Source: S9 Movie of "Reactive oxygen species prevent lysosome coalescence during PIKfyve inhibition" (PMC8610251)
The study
The authors expose cultured cells (mouse RAW macrophages, human RPE and HeLa cells) to agents used to generate reactive oxygen species, with or without a drug that blocks the lipid kinase PIKfyve, and examine lysosome size, number, movement and fusion.

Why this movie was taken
It belongs to a live-imaging set comparing lysosome motility in RPE (retinal pigment epithelial) cells given vehicle, different ROS agents or nocodazole. Here the cells received 1 µM rotenone, a mitochondrial electron transport chain inhibitor, for 60 min; no PIKfyve inhibitor is listed. Lysosomes (here including late endosomes and endolysosomes) were pre-loaded with the fluid-phase dye Lucifer yellow, shown in greyscale. The paper tracked lysosomes with Imaris software; the thin lines overlaid on the image are probably those tracks, though the caption does not say so. Single panel, single mid-cell plane, spinning disc confocal, one frame every 8 s for about 6 min; printed clock 0:00 to 6:03. Scale bar 10 µm.

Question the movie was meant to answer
How do lysosomes move in RPE cells treated with rotenone, in speed, path length and net displacement?

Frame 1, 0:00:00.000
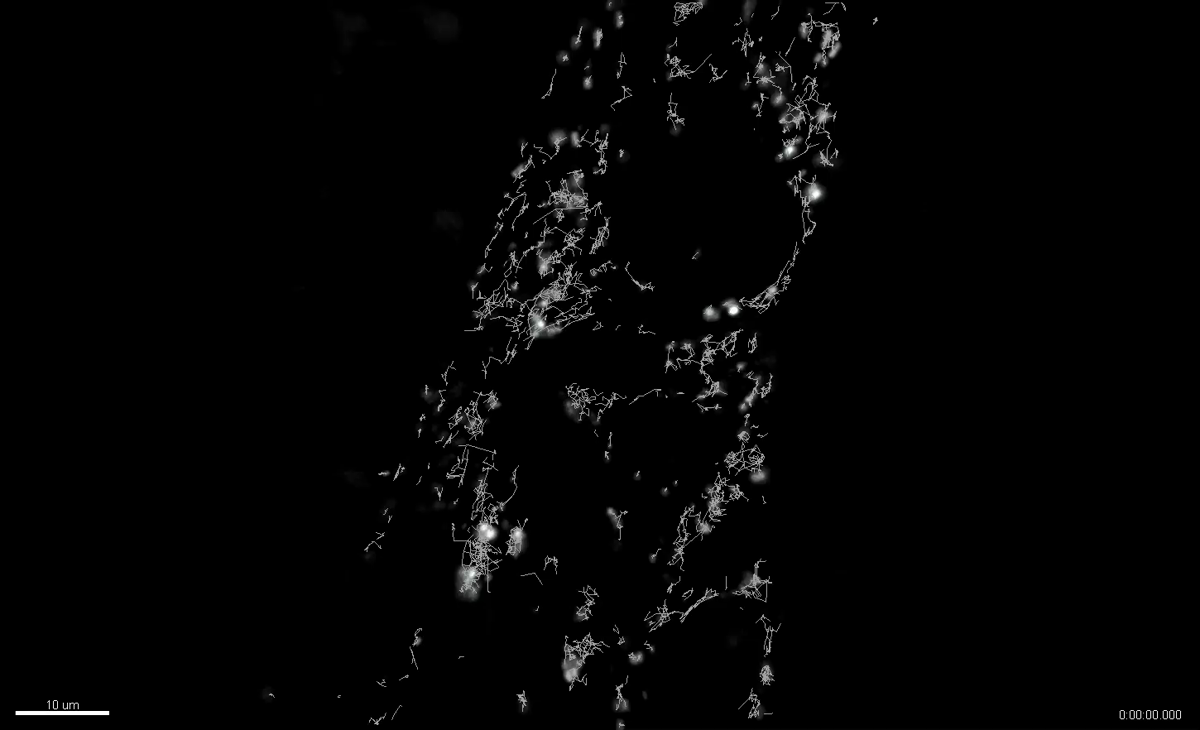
Lysosomes in these RPE cells carry Lucifer yellow, swallowed from the medium by fluid-phase endocytosis and delivered along the endocytic route, so the signal marks their lumens. Normally, kinesins pull lysosomes outward along microtubules and dynein pulls them inward, with pauses and actin tethering between runs. This traffic lets them meet, exchange contents and separate again. Rotenone blocks complex I, which can leak electrons to form superoxide and can lower ATP. In other work it also binds tubulin and destabilises microtubules, so slower lysosomes would not by themselves implicate ROS.

After 60 min of rotenone, the lysosomes remain dispersed through the cytoplasm as many separate puncta, with a few brighter bodies or unresolved clusters. They skirt large dye-free areas, the upper one rounded and about 20 µm across, probably a nucleus; a second lower area may belong to a neighbouring cell.

One frame cannot show movement, but the overlaid paths, if they are full-length tracks, preview it: most are compact tangles a few micrometres across, suggesting confined back-and-forth motion with little net displacement. A few run longer, including a smooth arc in the lower cytoplasm, as expected of microtubule transport. Abrupt straight jumps in crowded regions may be linking errors.

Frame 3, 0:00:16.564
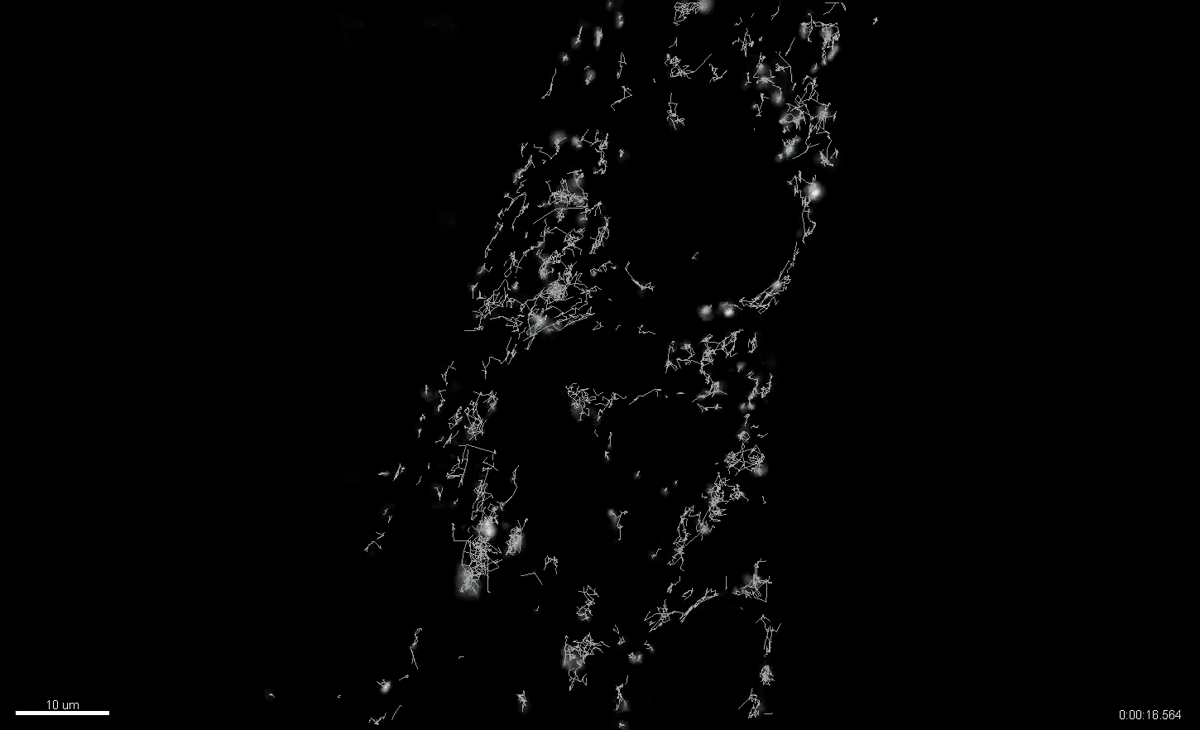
Over these 16 s most lysosomes jiggle in place rather than travel, which fits organelles paused, tethered or crowded between motor-driven runs. The bright pair below the upper dye-free area roughly keeps its spacing, about 2.6 µm, and shifts together by about 0.7 µm, while the bright lysosome at that area's edge barely moves. This points to local movement, perhaps a shared tether or cytoplasmic flow, rather than drift of the whole field. The net rate, about 0.04 µm/s, is far below typical motor runs, although sampling every 8 s can hide short back-and-forth trips.

One lysosome becomes sharp and bright near the lower-left margin in the last 8 s. A faint blur lay about 3 µm farther out one frame before, so it may have run inward at roughly 0.35 µm/s while rising into focus; a separate lysosome entering the plane would look the same.

Lucifer yellow dims across much of the field, including out-of-focus haze, but almost all of the loss falls between the first two frames. Such a single step fits a change in focus or image scaling better than steady bleaching, and gives no sign of dye release. The paths do not grow with time, supporting the reading that they are full-length tracks.

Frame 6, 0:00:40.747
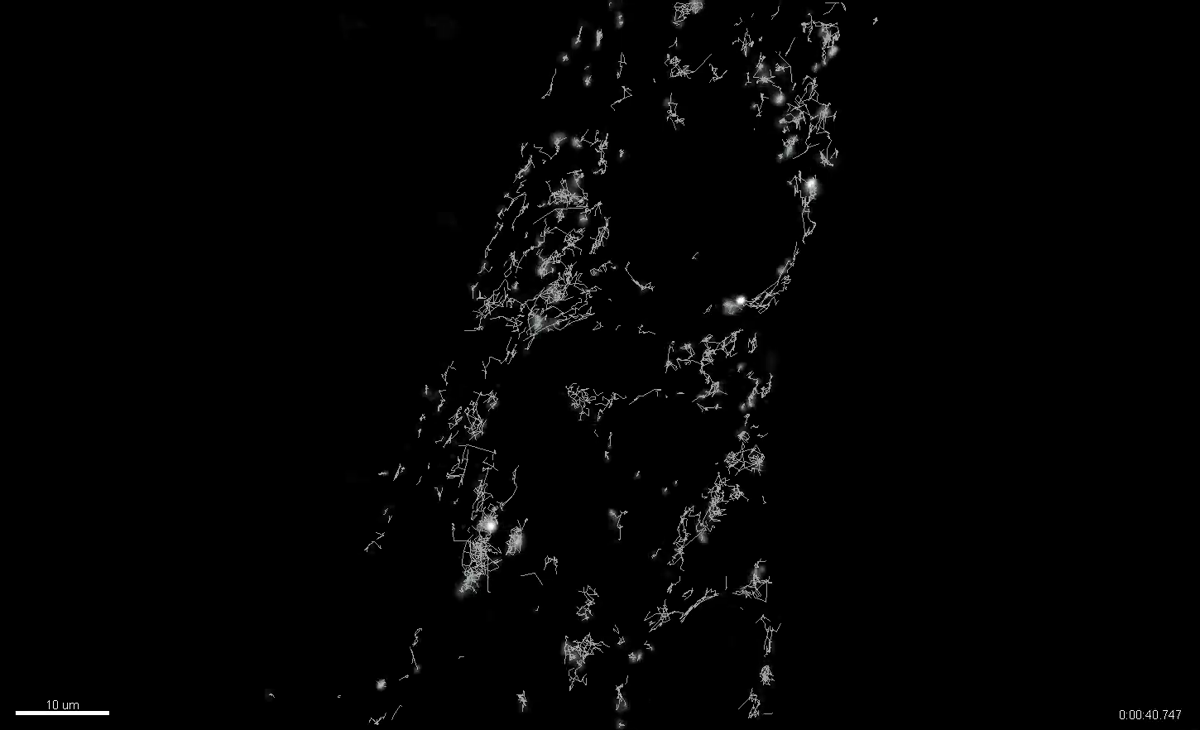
A pair of bright lysosomes under the putative nucleus breaks out of local jiggling and moves along its margin, probably drawn by motors on a shared microtubule path. They barely advance for 16 s. In the last 8 s the trailing one covers about 2 µm (roughly 0.25 µm/s) and the leading one rather less, so their spacing falls from about 2.4 to just over 1 µm. This weakens my earlier idea of a rigid shared tether. It also shows that directed movement persists after rotenone, as intermittent runs between pauses.

The two now touch or overlap but remain distinct, so docking is possible and fusion is not shown. The leader brightened before they closed up, so focus explains its brightness better than dye transfer does.

In the lower-left cytoplasm, a broad bright body fades while a lysosome or tight cluster about 6 µm away sharpens. These opposite changes suggest movement in depth rather than bleaching alone. Most other lysosomes stay confined.

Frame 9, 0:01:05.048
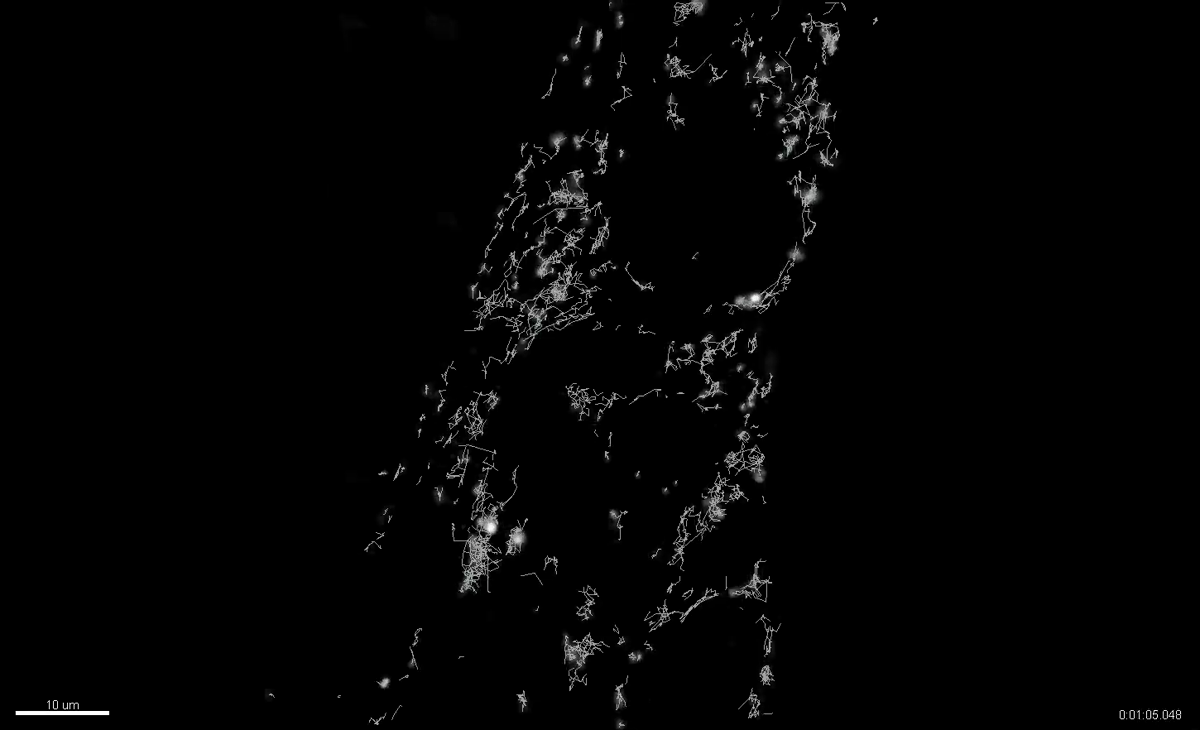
Motors still drive runs after rotenone, but the runs are short and sometimes reverse. The docked pair under the putative nucleus goes on another 1.5 µm or so in the first 8 s (about 0.2 µm/s), then the leader stops for 16 s. The trailing lysosome slips back slightly, widening their spacing from roughly 1 to 1.5 µm. That argues against fusion; a brief contact remains possible, but content exchange is not shown.

Farther along the same margin, a dimmer lysosome advances nearly 3 µm in 16 s in the pair's direction, then retreats by over half a micrometre. The shared route suggests shared microtubules, and the reversal suggests alternating kinesin and dynein, or elastic recoil after a motor detaches. The bright lysosome at the nuclear edge shifts about 1 µm the opposite way while fading sharply, probably leaving focus.

Most others remain confined, so net displacement stays small despite these episodes.

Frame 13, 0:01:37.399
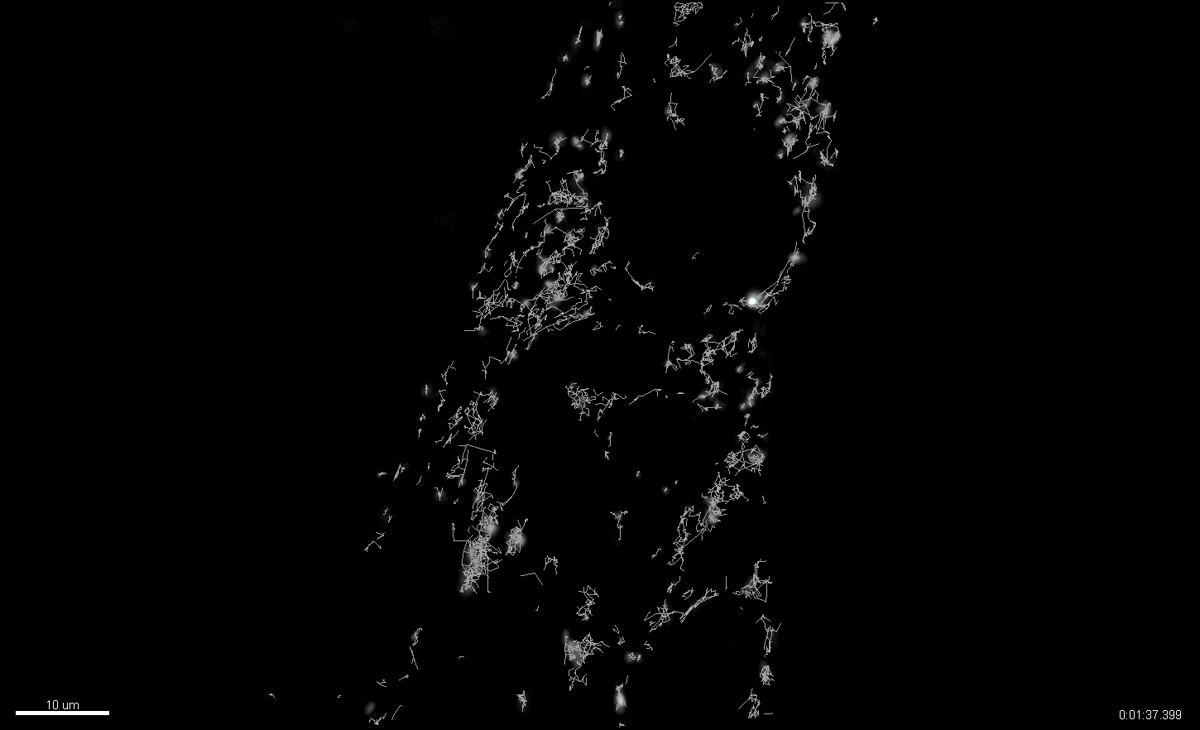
The two lysosomes under the putative nucleus close up again. The leader stays nearly still, slipping back less than half a micrometre, while the trailing one closes a gap of about 1.5 µm over the last 16 s or so, until only one round, bright body is resolved. This makes renewed docking, or the start of fusion, more plausible than before. However, one lysosome could lie over the other or have left focus, so fusion would need them to stay together and move as one.

Near the lower-left margin, a lysosome jitters in place for 16 s, then probably runs about 3 µm away, reaching roughly 0.27 µm/s in the last 8 s as it dims and blurs. This again fits a motor-driven run after a pause, here partly in depth.

The bright body in the lower-left cytoplasm wobbles by under 1 µm, then fades within 16 s. Loss of focus is likeliest, though dye release by rupture or exocytosis cannot be excluded. Most other lysosomes remain confined.

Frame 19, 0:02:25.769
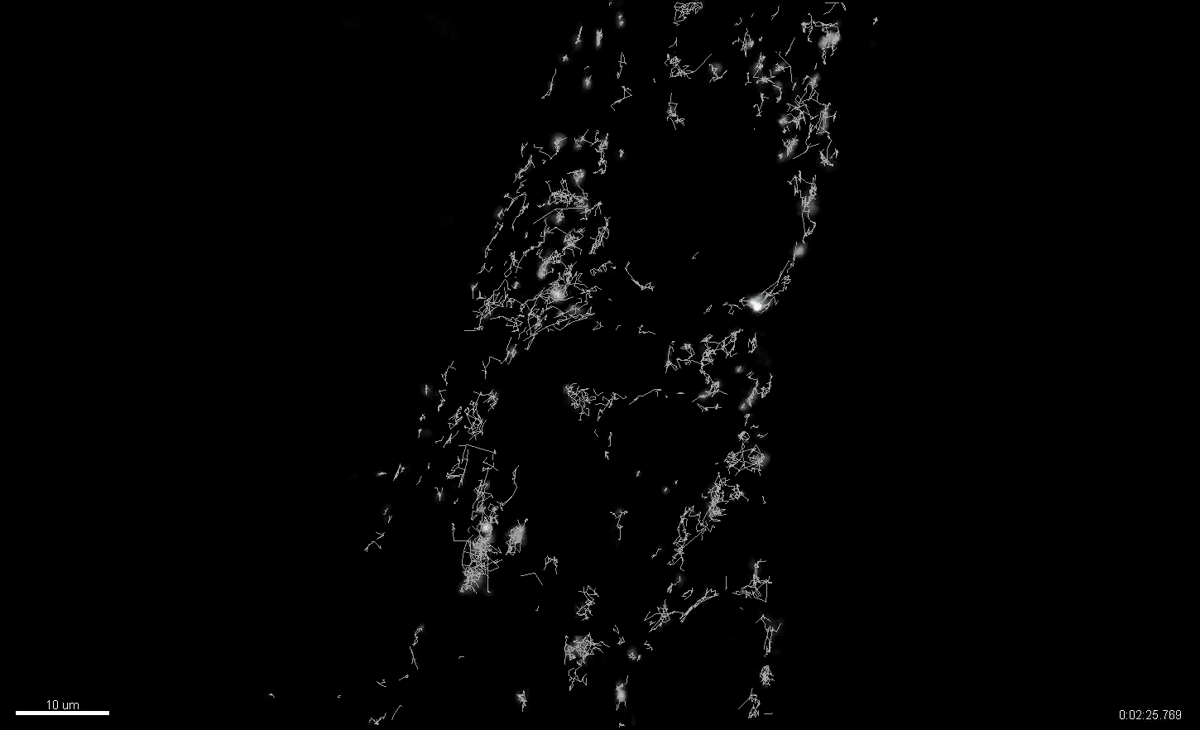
The two lysosomes under the putative nucleus stay in contact for these 48 s, but they seem to change places, which speaks against fusion. At first one compact bright body is resolved inside a dimmer halo. From the second step the bright one slips back by about half a micrometre, and the dim body now lies ahead of it along the margin, where earlier the dim one trailed. Two lysosomes sliding past each other, partly one above the other, fit this best; a third lysosome arriving would look similar. The bright part lengthens late on and ends only about 0.6 µm from where it began.

Farther along that margin, the dimmer lysosome again reverses: it moves about 1 µm toward the pair, then about 2 µm back, mostly within one 8 s step, and ends nearly 1 µm farther away. Such motion adds path length with little net displacement.

In the lower-left cytoplasm, a bright lysosome appears within 8 s near where one had faded, wobbles by about half a micrometre for 16 s, then dims while moving roughly 1 µm. It probably rose into focus. If it is the same organelle, this argues against the rupture or exocytosis I left open. Most others remain confined.

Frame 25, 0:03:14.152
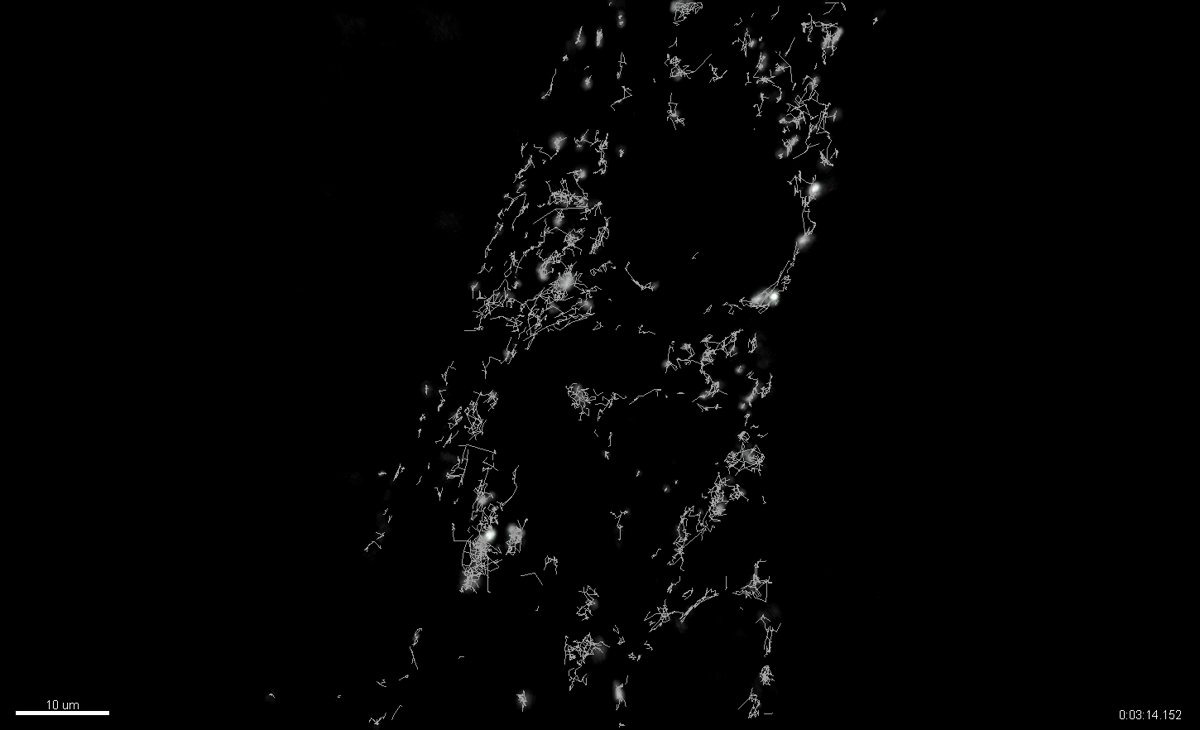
The two lysosomes under the putative nucleus are resolved again, so their long contact was probably docking or overlap without complete fusion. The elongated body stays nearly in place for about 32 s, but from 2:42 to about 2:58 it shows two bodies of similar brightness, roughly 1 µm apart. The front one then brightens and moves on by about 1.2 µm in 8 s and half a micrometre in the next, while a dimmer body remains in contact about 1.5 µm behind. Because the brightness difference came and went without any clear change in identity, focus affects it strongly. It is weak evidence against content mixing, and a transient "kiss" with partial exchange remains possible. Which of the original two now leads cannot be told.

Farther along that margin, two other lysosomes move away from the pair together, each by nearly 3 µm in 16 s (almost 0.2 µm/s), then both slip back by 1 to 2 µm. The pair stays put meanwhile, so the field is not drifting. Their synchrony suggests bending or sliding of a shared microtubule, or cytoplasmic flow, as well as the independent kinesin–dynein switching I proposed.

The lower-left bright lysosome brightens again while wobbling by roughly 1.5 µm, which favours movement through focus over dye loss. Most others remain confined.

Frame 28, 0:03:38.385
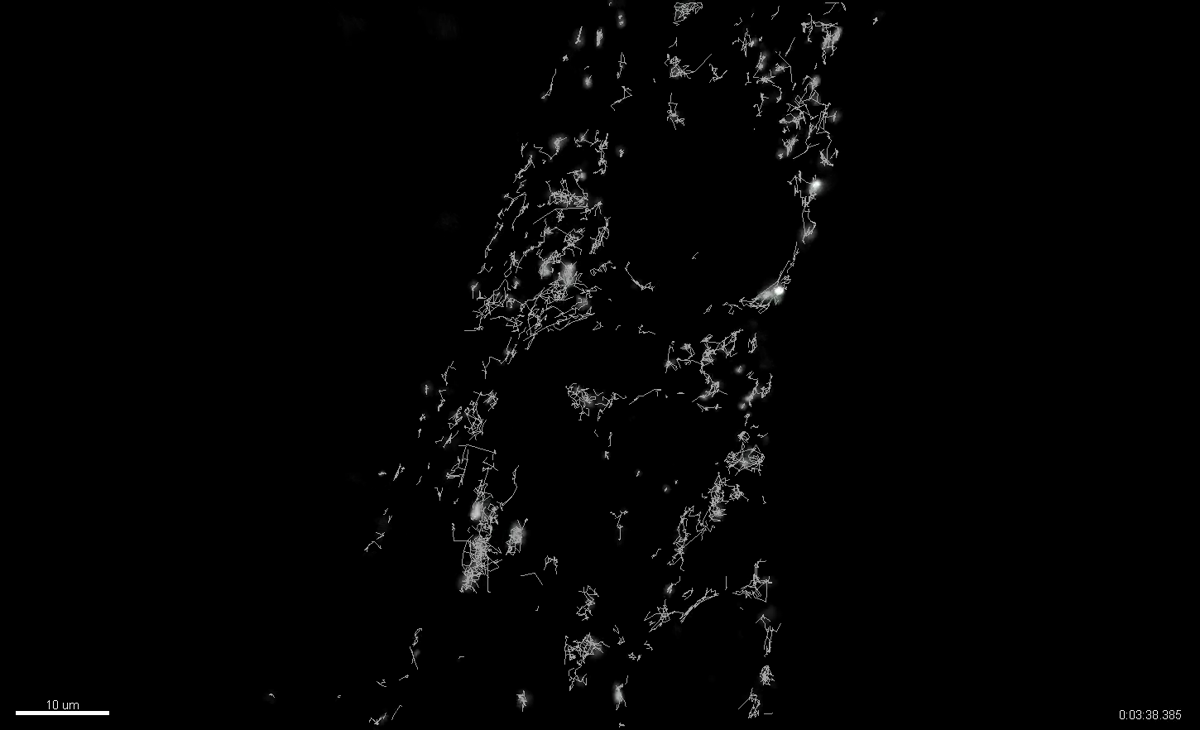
Lysosomes along the nuclear margin creep rather than run in this interval. In the first 8 s the two farther ones move away from the pair again, by about 0.5 to 0.8 µm each, while the pair's leader slips back slightly. The leader then advances about 0.9 µm over 16 s, and the dimmer body behind it follows by about half as much, so the two stay in contact or overlap as a bright head with a dim tail about 1.6 µm behind. The tail could be a tethered lysosome or a stretched tubule. Their unequal brightness again fits incomplete mixing, but focus could also produce it. Movement in the same direction but at different times fits separate motors on a shared track better than one sliding filament or bulk flow.

In the lower-left cytoplasm, the bright lysosome shifts by about 1 µm over 16 s, then disappears as an elongated body brightens about 2 µm away, where a dimmer neighbour was already visible. It may have run there to join that neighbour, or left focus while the neighbour rose into the plane. Most others remain confined.

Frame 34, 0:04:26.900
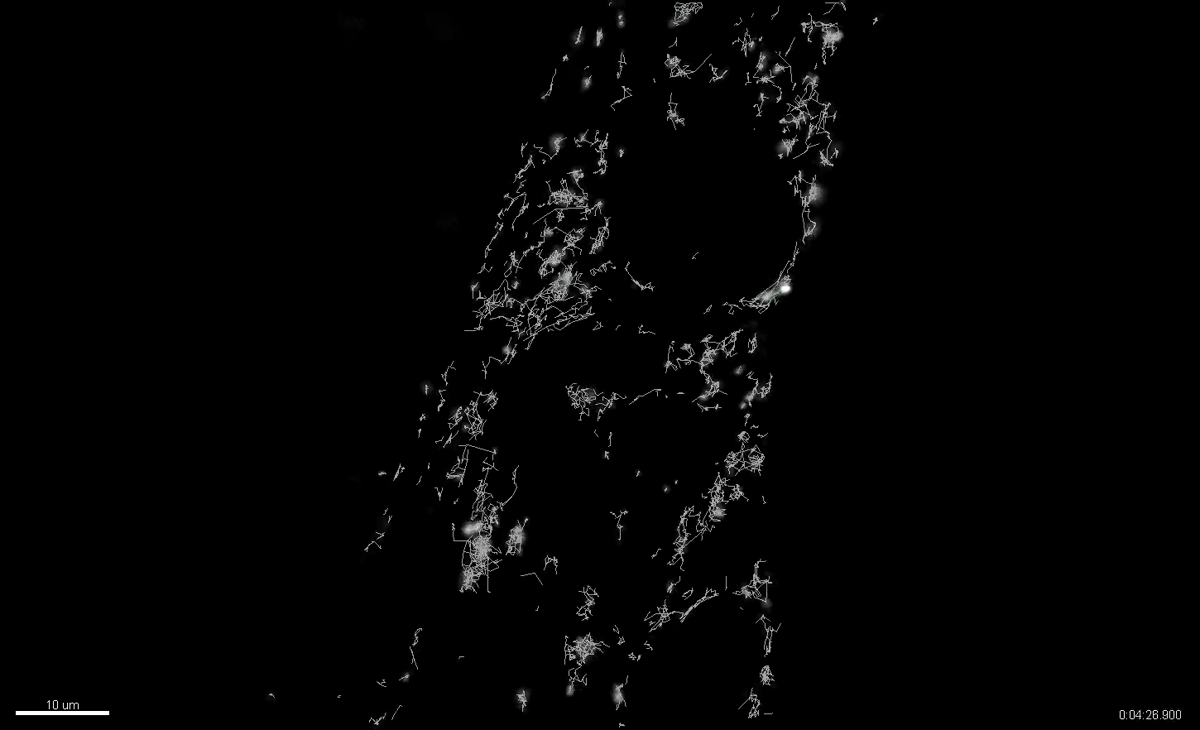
Rotenone-treated lysosomes along the nuclear margin stay engaged but nearly stalled. The pair's leader gains only about 0.7 µm in 48 s, mostly in small steps during the first half, and then holds within about 0.3 µm. The dim tail rounds up into a second body and does not keep pace: their spacing grows from about 1.6 to just over 2 µm, with only a dim bridge between them at the end. Two separately moving lysosomes fit this better than one fused organelle, though a thinning tubule between them is also possible. Weak motor pulling against a tether could explain the leader's stall, but so could low ATP or altered microtubules.

Farther along, the brighter of the other two lysosomes blurs, sharpens once, then blurs again as it slips back about 1 µm, while its neighbour hardly moves, again arguing against bulk flow. In the lower cytoplasm one lysosome flashes into focus in a single frame near 3:54, as brief movement through the plane would do.

In the lower-left cytoplasm, the elongated body sharpens and a broad one then sits roughly 2 µm away, leaving a dimmer neighbour behind. Within about 16 s more the two lie side by side and stay put. One lysosome moving ahead of its companion, partly in depth, would fit. Most others remain confined.

